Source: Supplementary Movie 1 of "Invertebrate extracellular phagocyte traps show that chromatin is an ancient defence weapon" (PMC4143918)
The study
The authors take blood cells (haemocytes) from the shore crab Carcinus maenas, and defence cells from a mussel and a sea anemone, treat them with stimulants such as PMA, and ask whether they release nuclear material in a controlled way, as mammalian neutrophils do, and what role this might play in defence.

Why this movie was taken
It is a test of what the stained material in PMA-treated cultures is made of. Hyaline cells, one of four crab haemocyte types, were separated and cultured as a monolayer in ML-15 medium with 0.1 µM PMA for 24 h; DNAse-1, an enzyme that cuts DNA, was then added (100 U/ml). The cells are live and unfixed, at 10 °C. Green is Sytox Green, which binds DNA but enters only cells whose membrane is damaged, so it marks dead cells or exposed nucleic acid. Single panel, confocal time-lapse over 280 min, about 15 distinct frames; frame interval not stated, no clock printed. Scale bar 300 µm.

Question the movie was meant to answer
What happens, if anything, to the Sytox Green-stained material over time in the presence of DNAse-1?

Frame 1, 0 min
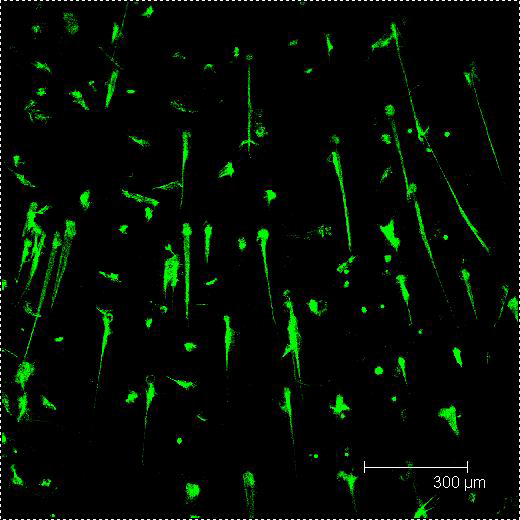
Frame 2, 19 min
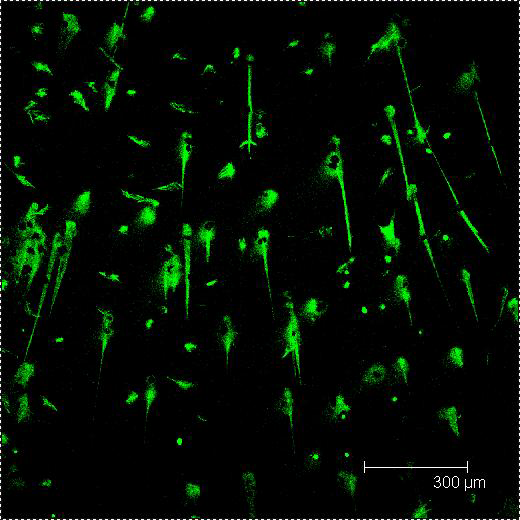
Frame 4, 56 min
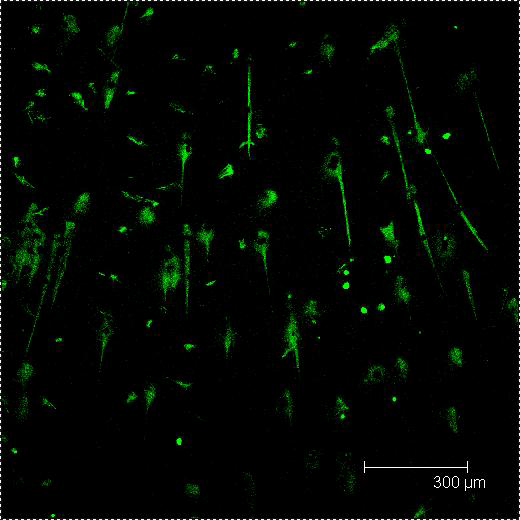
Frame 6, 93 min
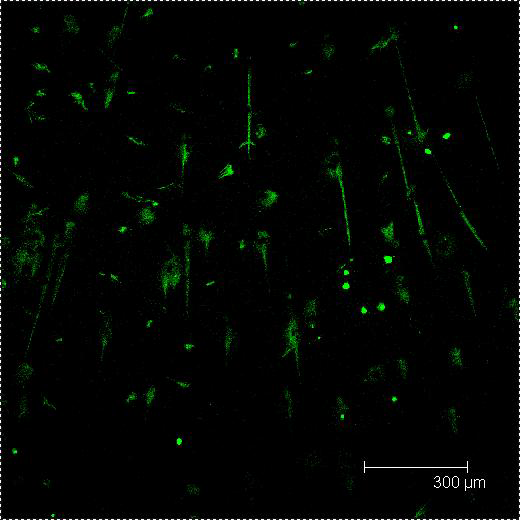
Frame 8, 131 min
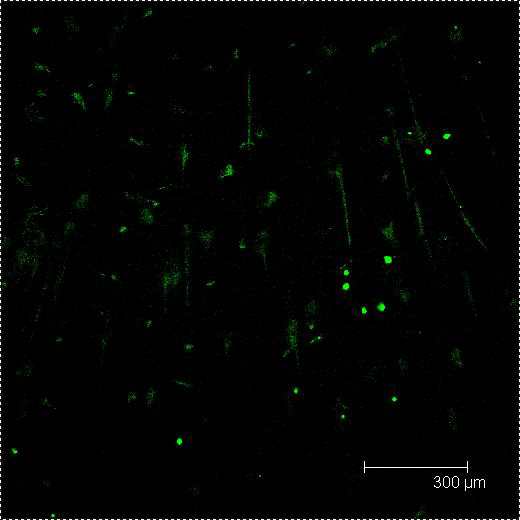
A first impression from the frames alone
Nuclear bursting is concentrated just after the assay starts, as if enzyme addition or handling triggers it. Frames show: about four compact nuclei become wide, faint haloes within the first 37 min, and only a few do so in the following 240 min, although cells had already been in PMA for 24 h and other nuclei stayed compact and visible. A steady late PMA response would not be expected to bunch like this. Inference: DNAse reaching the nuclei of leaky cells may cut chromatin links and let the compacted DNA expand before it is removed, or the liquid addition may rupture fragile cells. If so, some haloes are products of the test, not release that PMA had already caused. The two neighbours bursting in the same interval could share a local cause, but the count is too small to show coupling.

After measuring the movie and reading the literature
Crab DNA clumps puff sideways as recording starts
In one recording of crab blood cells in a DNA-cutting enzyme test, about a fifth of the stained DNA clumps (22 of 102) puff out within the first 19 minutes, mostly toward the same side, and almost none do so later; what triggers this is untested.

The cause of what follows cannot be tested here: no recording before enzyme addition, no inactive-enzyme or medium control, and no stated delay before frame 1. It is one crab movie, and the one other movie, of sea anemone cells, does not repeat it.

The movie shows Sytox-stained crab chromatin dissolving under DNAse. The first reader saw about four nuclei open into haloes within 37 min. Two are clear: one compact nucleus becomes a ring with a dark middle at 19 min. The third ring may belong to a different cell from its bright dot, and the fourth merges with a comet-shaped neighbour. For compact nuclei alone the early excess is 4 against 1, P 0.056 to 0.001: suggestive only.

The wider event is firmer. In the first interval 22 of 102 stained objects throw out new haze, then two patches appear, then almost nothing. Eighteen of the 22 are extended pieces, mostly comets and strand heads, so 'nuclear bursting' is largely the wrong name. One real burst occurs at 131 min. Early haloes pasted into late frames are nearly always found, so the later quiet is real.

The haze is one-sided. Of 56 informative objects, 42 brighten on the west side; in the next interval 21 of 40 do, and in frame 1 itself 25 of 50. Six persistent nuclei show no westward smear, drift is under a pixel and shafts stay thin, which argues against optics. Against a tidy story, a mirrored-mask control leans west too (36 of 61), three of six persistent nuclei gain some haze, weaker haloes scatter in direction, and background and strands brighten in frame 2.

I infer, without a test, a disturbance at the start, probably liquid movement on chromatin loosened by enzyme or dye. Enzyme cutting alone does not predict a shared side; PMA release after 24 h does not predict one pulse. Expansion precedes net loss: stained cores keep 96% of brightness in frame 2 and 46% by frame 4. Hollow haloes also occur in mussel cells with PMA and no stated DNAse, so the ring shape does not implicate the enzyme.

All six figures and the supplement text show no such expansion. The nearest paper opened describes chromatin swelling in neutrophils; a DNase time-lapse of model traps describes gradual fading. What is new is small: a brief sideways puff when the recording starts. That the material is DNA is unaffected. Imaging before addition, then adding inactive enzyme or medium at the same flow, would decide it.

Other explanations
1. Enzyme cutting alone swells chromatin (about 25%; may also contribute to the best explanation). For: the puff precedes net loss (stained core 0.96, 0.76, 0.46 of start in frames 2-4). Against: does not predict a shared side; no repeat in the anemone movie; 80 of 102 objects do not puff. Not tested with inactive enzyme.
2. Sytox binding or light damage at first scan (about 8%). For: dye on for about 20 min, nuclei and strands still brightening. Against: one-sidedness.
3. Ordinary late PMA release (about 5%). For: hollow haloes appear in mussel cells with PMA and no DNAse mentioned (Fig. 6c), and one burst does occur late. Against: one pulse after 24 h.
4. Imaging artefact: focus, drift, gain, display (about 7%). For: background and strands rise in frame 2. Against: thin shafts, 0.6 px drift, nucleus A losing its centre, no westward smear at persistent nuclei.
Loss of a fragile subset would explain why the pulse stops, not what starts it. Coupling of neighbours B and C: not testable, n=2.

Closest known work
Nearest opened: PMC6138659 (Neubert 2018, passages): chromatin swelling ruptures PMA-treated neutrophils. Same: sudden expansion of compact chromatin. Differs: no enzyme addition, no shared side, mostly intact cells rather than extruded chromatin.
PMC9959986 (passages): time-lapse DNase I digestion of model chromatin and NETs; gradual fading, hourly frames; no initial expansion in the passages read.
PMC4143918 (source, opened): same movie, reports dissolution only.
PMC4557362 (opening of abstract only): intercalators including Sytox Green perturb DNA. PMC8933507 (opening of abstract only): low-salt swelling of nuclei.
Left as new: the one-interval, one-sided puff of mostly extruded chromatin at the start of a DNAse recording, in one movie.

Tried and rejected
Defocus, drift and gain as the whole cause. Late halos missed for lack of sensitivity. Concentration in the lower-right field: only 6 of 23 patches lie there. Compact-nucleus statistics as main evidence: marginal, with ambiguous events. Coupling of B and C: not testable. The very small P values for 23 of 26 patches are not used, because patches sharing one cause are not independent; the same caution applies to P=0.0002 for direction. The resultant of 0.89 is on selected patches; the count of 42 of 56 objects replaces it as main evidence.

